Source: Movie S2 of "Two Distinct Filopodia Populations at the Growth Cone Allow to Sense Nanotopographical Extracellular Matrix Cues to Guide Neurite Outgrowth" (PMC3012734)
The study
The authors grow differentiated (serum-starved) mouse N1E-115 neuroblastoma cells, a neuron-like line, on laminin-coated glass coverslips that are either flat or carry a nanoscale ridge/groove pattern made of polyurethane acrylate, and compare the cells' shape and dynamics on the two surfaces.

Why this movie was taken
It is part of the basic description of live cell behaviour on the two substrates. Label-free phase contrast, no fluorescent marker and no drug treatment described. Two panels side by side: left, labelled "plain", the flat laminin-coated substrate; right, labelled "line", the laminin-coated pattern of parallel ridges, which run vertically in the image. Ridges are 350 nm wide and 350 nm high; the paper says it mainly used the pattern with grooves five times the ridge width, but the caption does not state the spacing here. The printed clock is in hours:minutes, from 00:00 to 02:56, over 35 frames (about 5 min apart, inferred). Scale bar 50 µm according to the caption.

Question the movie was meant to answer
How do the cell bodies and their neurites behave over time on each of the two substrates?

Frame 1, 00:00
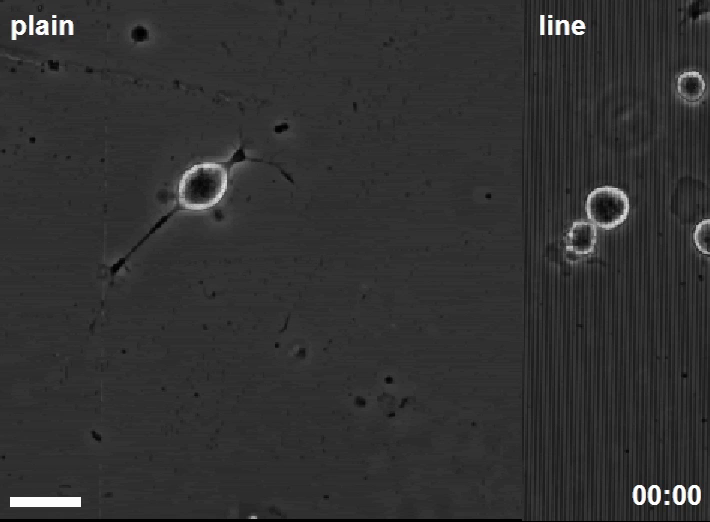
N1E-115 cells, deprived of serum, leave the cell cycle and become neuron-like. Laminin engages their integrins, and the resulting adhesions connect to actin, which drives filopodia and lamellipodia at growth cones, while microtubules fill and stabilise the shaft behind. Rho-family GTPases are known from other work to set the balance: Rac and Cdc42 favour protrusion, whereas RhoA-driven myosin contraction pulls neurites back and rounds the soma. The experiment asks how this balance plays out when adhesion is possible in every direction, and when 350 nm ridges, far narrower than a cell, may favour adhesions and filopodia running along one axis.

On the flat substrate, one cell is already differentiated and bipolar. Its soma, about 30 µm across, is drawn into a spindle between two opposed neurites, which suggests they are under tension. One runs straight for roughly 60 µm to a small dark swelling, probably a growth cone; the other thickens close to the soma, then continues as a thin, bent process.

On the ridges, the cells are rounded, with bright phase halos showing that they stand tall and are little spread. A smaller cell touching a larger one has a blebby margin and thin material at its base, possibly early protrusions or debris. No ridge-aligned neurite is evident yet.

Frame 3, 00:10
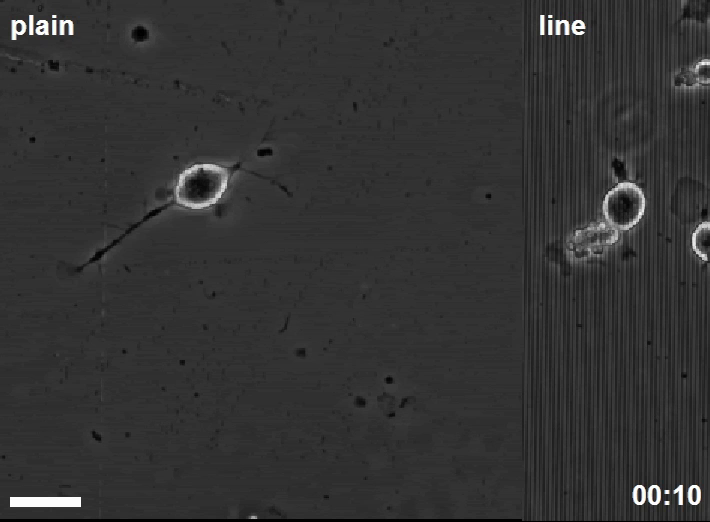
On the flat substrate, the growth cone of the long neurite is exploring and changing course. It briefly holds both a thin trailing branch and a pale, fan-like lamella, then keeps the lamellar side. The neurite swings to the new heading and lengthens by roughly 20 µm, probably because Rac-driven actin builds new laminin adhesions there while the other branch loses grip. The opposite neurite gains little length and its thick base thins, so the soma shifts its long axis slightly, as expected if it is held between unequal pulls.

On the ridges, the larger cell first slides about 12 µm across the ridges, mostly by 00:05, with its neighbour still attached, so an unanchored soma can cross the pattern. It meanwhile puts out a dark, flat process that reaches about 15–20 µm in ten minutes, nearly along the ridge axis. This is the first hint of guidance, though one process could align by chance. Its smaller neighbour and an upper cell now bleb vigorously, so the earlier blebby margin was probably the onset of blebbing rather than protrusion. Actomyosin pressure drives blebs; contractile remodelling and apoptosis both remain possible.

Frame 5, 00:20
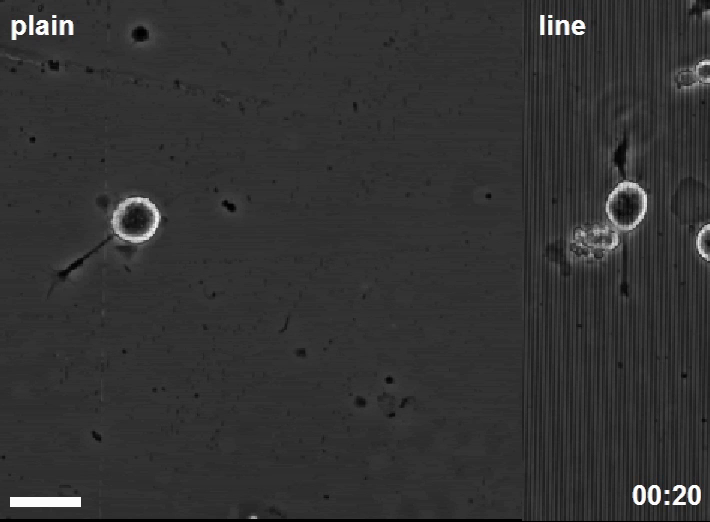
On the flat substrate, the cell loses its two-way tension and its soma moves toward the surviving growth cone. The trailing neurite lets go and is mostly withdrawn by 00:15, leaving a wisp that then disappears, while the soma rounds and travels about 50 µm in ten minutes. The leading growth cone advances only some 10–15 µm, so the neurite between them shortens from roughly 80 to 50 µm: the cell is moving up along its own process. Probably the front keeps its laminin adhesions while the rear ones fail, and actomyosin contraction draws in both tail and soma.

On the ridges, the large cell becomes bipolar along the ridge axis. Its first process reaches about 30 µm, and an opposite one nearly 50 µm, ending in a dark swelling, probably a growth cone; the dark spot below the soma at 00:10 was probably its tip. Two opposed aligned processes strengthen the case for guidance, and balanced pulls may explain why this soma barely moves. Its neighbour keeps blebbing without spreading.

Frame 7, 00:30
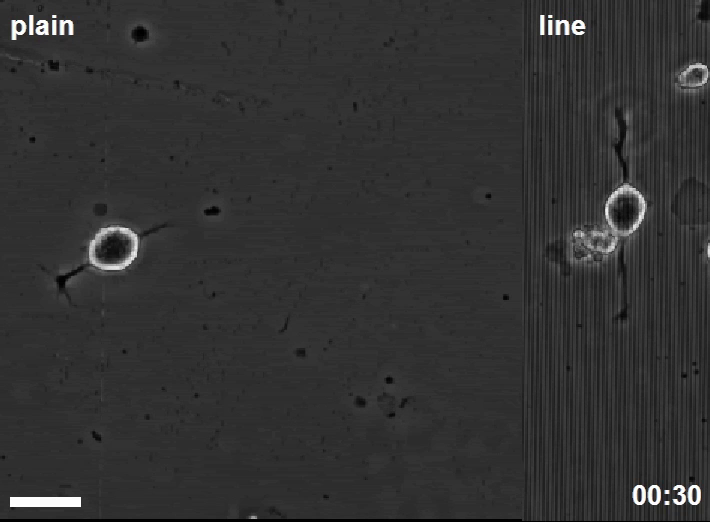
On the flat substrate, the cell keeps hauling its soma toward the stalled front growth cone, now while acquiring a new rear process. The soma travels about 25 µm and the leading neurite shortens from roughly 50 to 25 µm, its cone ending up with two thin, diverging branches, as if sampling new headings. The rear process reaches about 20 µm, but its tip barely advances after 00:25. It therefore probably lengthens largely because an adhesion stays put as the soma leaves, rather than by outgrowth alone. A short protrusion beside it fails to persist.

On the ridges, both neurites advance in opposite directions, reaching roughly 55 and 60 µm, while the soma shifts only a few micrometres and tapers at their bases. One growth cone veers off axis at 00:25 but is back near it by 00:30, suggesting that the ridges bias steering without preventing lateral exploration. The contacting neighbour still blebs. The upper cell, earlier split into lobes, has smoothed but remains unspread; a pause in blebbing fits either reversible contraction or a dying cell.

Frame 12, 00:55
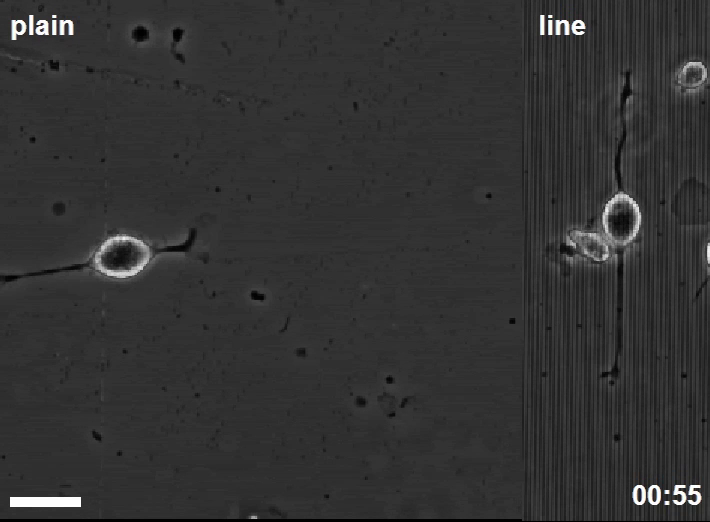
On the flat substrate, the cell stops travelling and rebuilds two-way tension. Its stalled front growth cone commits to one branch: a new process with a small lamella advances about 25 µm between 00:35 and 00:45, then slows near the field edge. The losing branch thins to a thread and is gone by 00:50, probably as its adhesions fail. This neurite now exceeds 65 µm. Opposite it, the process first read as mostly a passive tether fans out and steers, bending sharply and reaching about 40 µm, so it now carries an active growth cone. The soma stretches into a spindle and drifts only about 8 µm net, backward.

On the ridges, the main cell extends both neurites without a lasting side branch, to roughly 85 and 90 µm. The lower tip advances about 40 µm, the upper about 25 µm, and the soma shifts slightly toward the faster side. Ridges probably favour persistence by limiting stable off-axis adhesions, although the lower cone still probes sideways. They do not forbid oblique growth: another cell at the field edge puts out a thin process of about 20 µm, roughly 30° off the axis, between 00:45 and 00:55. The blebbing neighbour smooths by 00:55, but dark material gathers at its far side, so recovery and cell death both remain possible.

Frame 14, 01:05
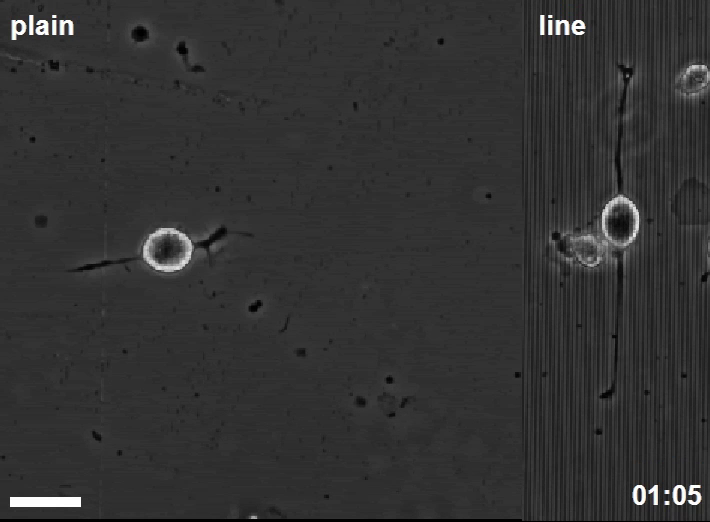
On the flat substrate, the cell reverses polarity: its former rear growth cone becomes the front, and the old front neurite becomes a tail. The new leading cone splits by 01:00 into two arms with a pale lamella, while the soma edges only about 8 µm toward it. Between 01:00 and 01:05 the opposite neurite lets go, its tip withdrawing nearly 50 µm or more into a tapered end, and within the same interval the soma rounds and jumps about 24 µm. The pairing suggests that loss of the tail's adhesions releases stored tension, with actomyosin contraction probably helping, although the order of the two is not resolved. One leading arm thickens and extends a thin thread; the other thins, another branch competition.

On the ridges, the main cell keeps opposed anchorage and its soma stays nearly still. The upper neurite gains only about 5 µm, the lower about 15 µm, reaching roughly 90 and 105 µm. The upper cone's sideways arm at 01:00 is mostly gone by 01:05, and the lower tip now hooks off axis. The edge cell's oblique process thickens at its end and withdraws nearly to its soma by 01:05. Ridges thus appear to limit lasting off-axis growth rather than probing.

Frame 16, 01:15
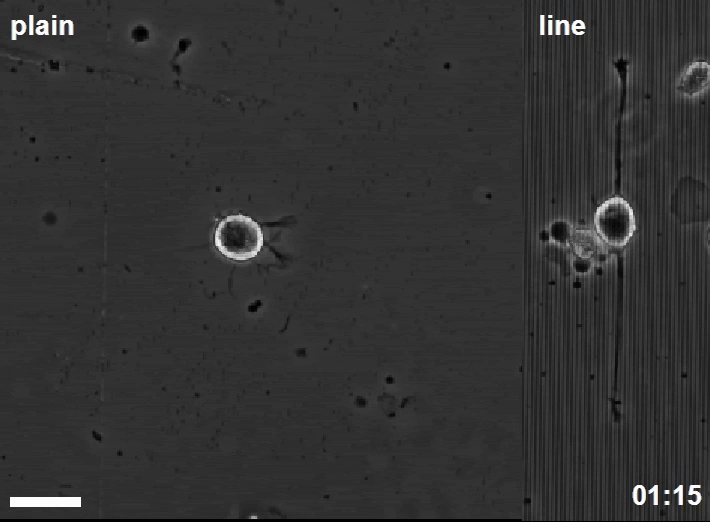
On the flat substrate, the cell completes its polarity reversal by hauling its soma into its new front. The soma travels about 35 µm by 01:10, as the tail collapses to a roughly 20 µm stub, then only about 15 µm more as that stub fades to a wisp. This fast-then-slow course fits release of stored tension once rear adhesions fail, probably with actomyosin contraction. The soma overruns the short leading neurite, so at 01:10 only faint flat protrusions ring it. By 01:15 two diverging processes of about 20–25 µm, with pale lamella between them, extend ahead, so protrusion restarts mainly at the front.

On the ridges, the lower growth cone forks, loses its hook and realigns, gaining about 15 µm to reach roughly 120 µm. The upper gains about 5 µm, and the soma shifts only a few micrometres. The contacting neighbour now bears large, dark, rounded bodies, either renewed blebs or fragments, and its bright rim has dulled, so death is becoming more likely than reversible blebbing.

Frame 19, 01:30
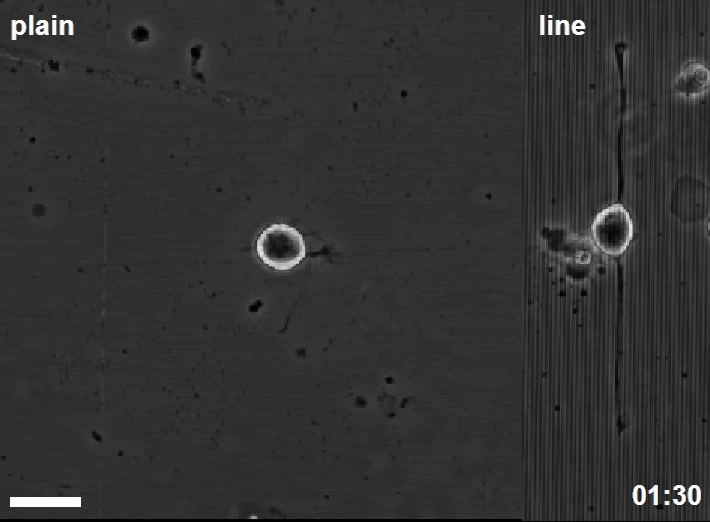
On the flat substrate, the cell settles into migration behind short, competing leading processes. Its soma moves about 30 µm at a nearly even 2 µm/min, unlike the earlier fast release from a tail. The front advances with it, so protrusion and soma pulling now seem coupled. The two arms extend to about 40 and 30 µm by 01:20, and a thin link joins their ends by 01:25. By 01:30 the upper arm is a fine thread, while the lower carries a dark node, probably the dominant growth cone, with the stronger adhesions. Rear wisps fade, so no lasting tail opposes the front.

On the ridges, both neurites stay aligned; the upper growth cone advances about 12 µm, the lower only about 6 µm. The soma shifts some 5 µm downward, so the upper neurite lengthens to about 115 µm while the lower stays near 120 µm. The lower cone slims, then hooks slightly off axis and straightens again with little net advance. The contacting neighbour's body shrinks to a small refractile ring among dark fragments, and the upper cell loses its bright rim, turning dark and granular beneath a large translucent bleb. Both changes now favour cell death over reversible blebbing.

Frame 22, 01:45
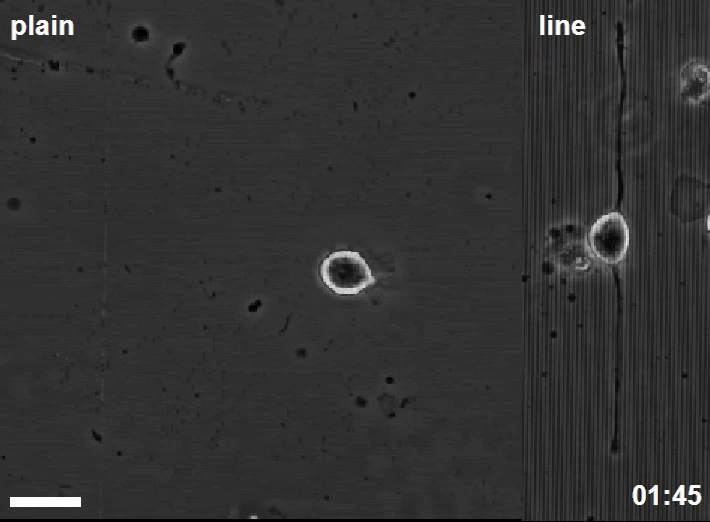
On the flat substrate, the cell speeds up by drawing its soma over its own leading process. The upper arm is gone by 01:35, leaving one process bent onto a slightly new heading. Its dark node advances more slowly than the soma, which covers about 10, 14 and then 25 µm in successive frames. By 01:45 the node has merged into a pointed soma front with a pale, fan-like lamella beyond it. Rac-driven protrusion probably renews adhesion ahead while actomyosin pulls the soma forward. With no tail to resist, protrusion here yields migration rather than a lasting neurite, so the even pace I described earlier has not held.

On the ridges, both neurites lengthen to roughly 130 µm while the soma shifts only about 6 µm. The lower cone pauses, broadens and hooks at 01:35–01:40, then slims and advances; the upper shows a brief side spike at 01:40 before extending further along the axis. Off-axis contacts therefore still fail to last. The neighbour remains fragmented, consistent with death.

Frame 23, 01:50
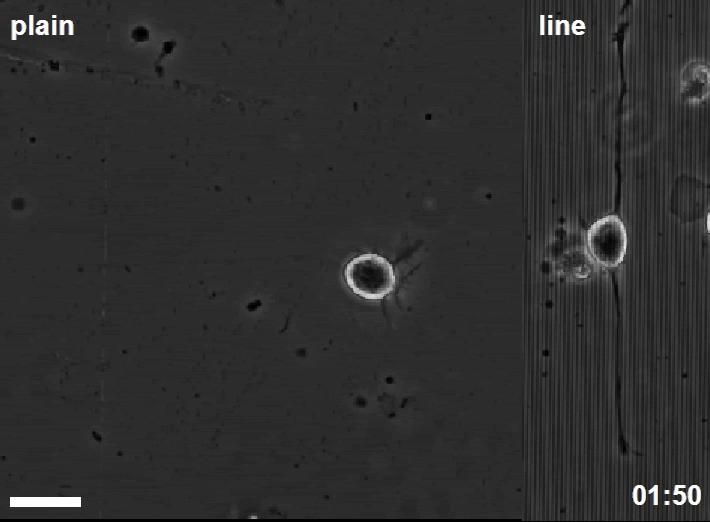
On the flat substrate, the cell replaces its single leading process with a spray of new ones. Its pointed front rounds off as the soma moves another 17 µm or so, and at least four thin, dark processes now splay from its leading half, the longest about 25 µm, with faint lamella between some of them. Actin protrusion has probably restarted at several laminin contacts at once, and no arm yet dominates. The cell keeps a front-to-rear bias, with no tail opposite, but within that front nothing on the surface appears to favour one heading.

On the ridges, both neurites of the main cell pause. The upper cone stays where it was, broadening with a short side spur, so that neurite remains near 135 µm. A separate, slightly zigzag process now enters from beyond the field and ends only about 6 µm from it, probably a neurite of another cell. The lower neurite gains almost nothing; its tip shifts about 6 µm sideways and sends out a short off-axis spike, so it crosses several ridges while probing. The soma moves only about 3–4 µm, still held between opposed neurites.

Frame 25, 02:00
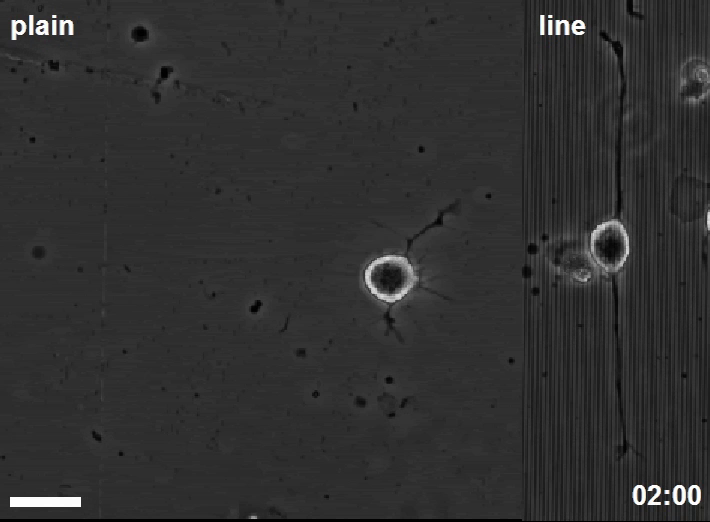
On the flat substrate, the cell turns its spray of protrusions into two main neurites and brakes its migration. The upper neurite grows from roughly 25 to 40 and then 50 µm, with a pale lamella beyond a dark node, while a branched lower one reaches about 30 µm. The forward-facing arms between them stay thin, and the soma advances only about 8 and then 6 µm. Divided traction probably lets outgrowth outpace soma pulling, although bends and side threads show that headings are still being tested.

On the ridges, the upper neurite, about 135 µm long, does not advance while the process from beyond the field thickens and moves roughly 10 µm into view. The upper cone throws a spike toward the incoming process's side at 01:55, then by 02:00 bends off axis the opposite way, leaving a wider gap; avoidance is possible, but ordinary probing would look the same. The incoming tip also turns across the ridges. The lower cone stalls and splays short spikes, while the soma shifts about 4 µm. Dark fragments separate further from the neighbour, consistent with death.

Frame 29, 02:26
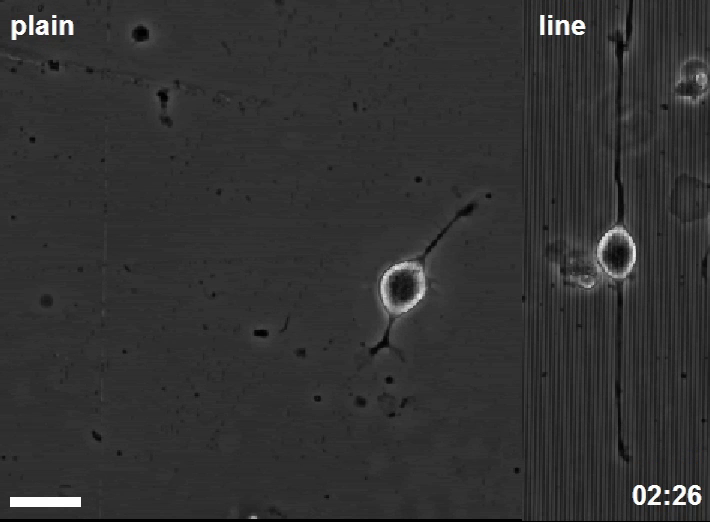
On the flat substrate, the cell goes from braked migration to a bipolar shape by keeping two of its competing protrusions. The thin forward arms are nearly gone by 02:10, while the upper neurite straightens and reaches about 55 µm. The lower one forks, narrows to a single tip by 02:15, then forks again, staying near 30 µm. The soma elongates between them and moves about 12 µm, mostly after 02:15. Actomyosin tension is probably now shared between two adherent growth cones, one of them still testing headings.

On the ridges, the lower cone gains about 10 µm by 02:05, then withdraws roughly 25 µm and throws out a 15 µm sideways arm by 02:10. That arm disappears as the neurite regrows along the axis, so ridges permit a turn but do not seem to stabilise it. The process from beyond the field descends past the level of the upper cone's tip by 02:05. By 02:10 the cone has straightened and a short bridge joins the two; they stay together through 02:26, with no immediate collapse. The soma shifts only about 7 µm between its long neurites.

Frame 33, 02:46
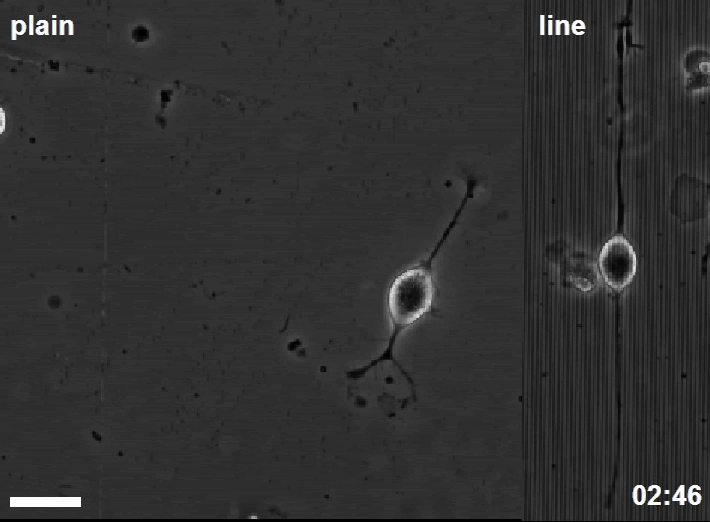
On the flat substrate, the cell turns its braked, bipolar state into real neurite growth, but keeps steering and branching. The upper growth cone briefly bends sideways at 02:31, then swings back to a steeper heading. By 02:46 it opens a pale lamella, and the neurite measures about 65 µm, up from 50. The lower neurite's fork now persists: a thicker arm with a dark end and a thin, curved one each reach about 30–35 µm beyond the branch point. Both probably hold laminin adhesions, so neither has been eliminated. The soma drifts only about 8 µm, as expected with anchorage at both poles.

On the ridges, the lower cone throws out a roughly 15 µm sideways arm at 02:36, loses it by 02:41, and then lengthens near the axis to about 150 µm, thin and slightly slanted. The upper cone, still touching the incoming process, also probes sideways, first forking, then bearing a thin arm at 02:41 that is gone by 02:46; the arm seen then on the other side belongs to the incoming process. This repeats the earlier pattern on both: ridges permit lateral probing but favour axial extension. The main soma shifts about 6 µm.

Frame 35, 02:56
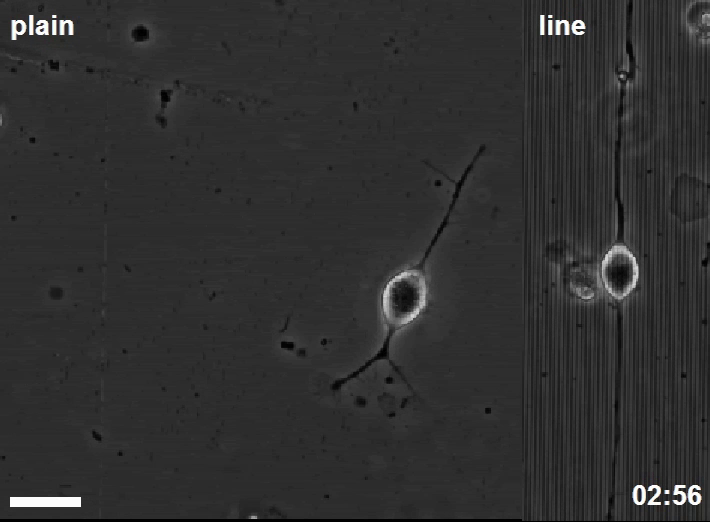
On the flat substrate, the cell lets one branch win at each pole. By 02:51 the upper growth cone has forked into two arms. By 02:56 one continues the neurite, now about 95 µm long, up from 65, while the other is left behind as a thin side thread of nearly 30 µm. At the lower pole, the dark-tipped arm extends to about 40 µm as its curved sibling thins and straightens, probably as it loses adhesion and microtubule support. Opposed anchorage still holds the soma, which drifts only about 5 µm.

On the ridges, the upper growth cone makes a sideways arm at 02:51, then pulls back some 30 µm to a small, phase-bright knob, leaving the neurite near 120 µm. Such a knob resembles the retraction bulbs formed in other cells when filopodia contract into a club (PMC3705140). The incoming process advances about 15 µm and still touches it. Contact-induced collapse is possible, but the two had been in contact since 02:10, so spontaneous retraction fits as well. The lower neurite reaches the field edge, more than 150 µm long. The soma shifts about 6 µm toward it, 4 µm of that as the upper neurite retracts, as if an opposing anchor had weakened. Aligned growth can also lose ground.

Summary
Serum-starved N1E-115 cells extend neurites by actin protrusion and integrin adhesion to laminin, which actomyosin contraction opposes. Whether outgrowth yields a long neurite or moves the soma seems to depend on how many opposed growth cones hold.

On the flat substrate, the bipolar cell lost its trailing neurite by 00:15–00:20 and drew its soma toward the remaining growth cone. It re-formed two neurites by 00:55, then lost the older front one at 01:05 and reversed. Until about 01:50 it migrated behind short, competing processes. From 02:00 it braked, kept two neurites, and by 02:56 had one about 95 µm long and a forked one opposite.

On the ridges, a rounded cell first slid about 12 µm sideways, sent out a process by 00:10 and was bipolar along the axis by 00:20. Its neurites reached about 115 and 120 µm by 01:30. Growth cones probed sideways without lasting turns. A process from outside the field appeared at 01:50 and touched the upper cone from 02:10. By 02:56 the upper neurite had retracted to about 120 µm, while the lower exceeded 150 µm.

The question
On the flat substrate, neurites grew in varied directions, branched, competed and were often withdrawn, and the soma travelled roughly 300 µm, reversing once (compare 00:00, 00:30, 01:30 and 02:00). On the ridges, two unbranched neurites stayed near the ridge axis and persisted, while the spindle-shaped soma drifted only about 45 µm in net terms, mostly along the axis (00:30 to 02:56).

The movie answers clearly for these two cells, but only partly for the substrates, because it follows one main cell on each. The starting states also differed, and the flat cell became stably bipolar late on. Another ridge cell grew a 20 µm process about 30° off axis and withdrew it (00:45–01:05). In the authors' Movie S1, the flat cell also grew and withdrew processes but its soma stayed within about 15 µm, and the ridge cell had long, near-axis neurites that branched. Short-lived flat neurites and long, persistent ridge neurites recur there; fast soma travel and absence of branching do not. The movie does not reveal the mechanism; reduced off-axis adhesion on the ridges is my inference.

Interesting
1. Loss of one neurite coincided with fast soma movement on the flat substrate (00:10–00:20, 01:00–01:10), and regaining opposed neurites accompanied braking. Neurite number may therefore gate migration, with tension as the link. I am moderately sure of the association, less of the cause: five-minute sampling does not resolve which came first, and an equally fast step (01:40–01:45) had no tail to lose. Laser-cutting one neurite on each substrate, with and without blebbistatin, would test it.

2. The ridge cell's upper growth cone retracted about 30 µm after some 45 minutes in contact with a process from outside the field (02:10–02:56). This could be contact-induced collapse, but the delay argues against a simple immediate response and it happened once, so confidence is low. Comparing retraction rates with and without contact, and imaging RhoA activity, would help.

3. Two ridge cells, the main cell's neighbour and an upper one, blebbed from about 00:05, smoothed for a time, then collapsed after about 01:10. The neighbour fragmented, and its remains stayed beside the soma as it drifted. This may be death with lasting adhesion, or attempted engulfment. Death is likely; engulfment is a guess. Annexin V, a caspase reporter and membrane labels would distinguish these.

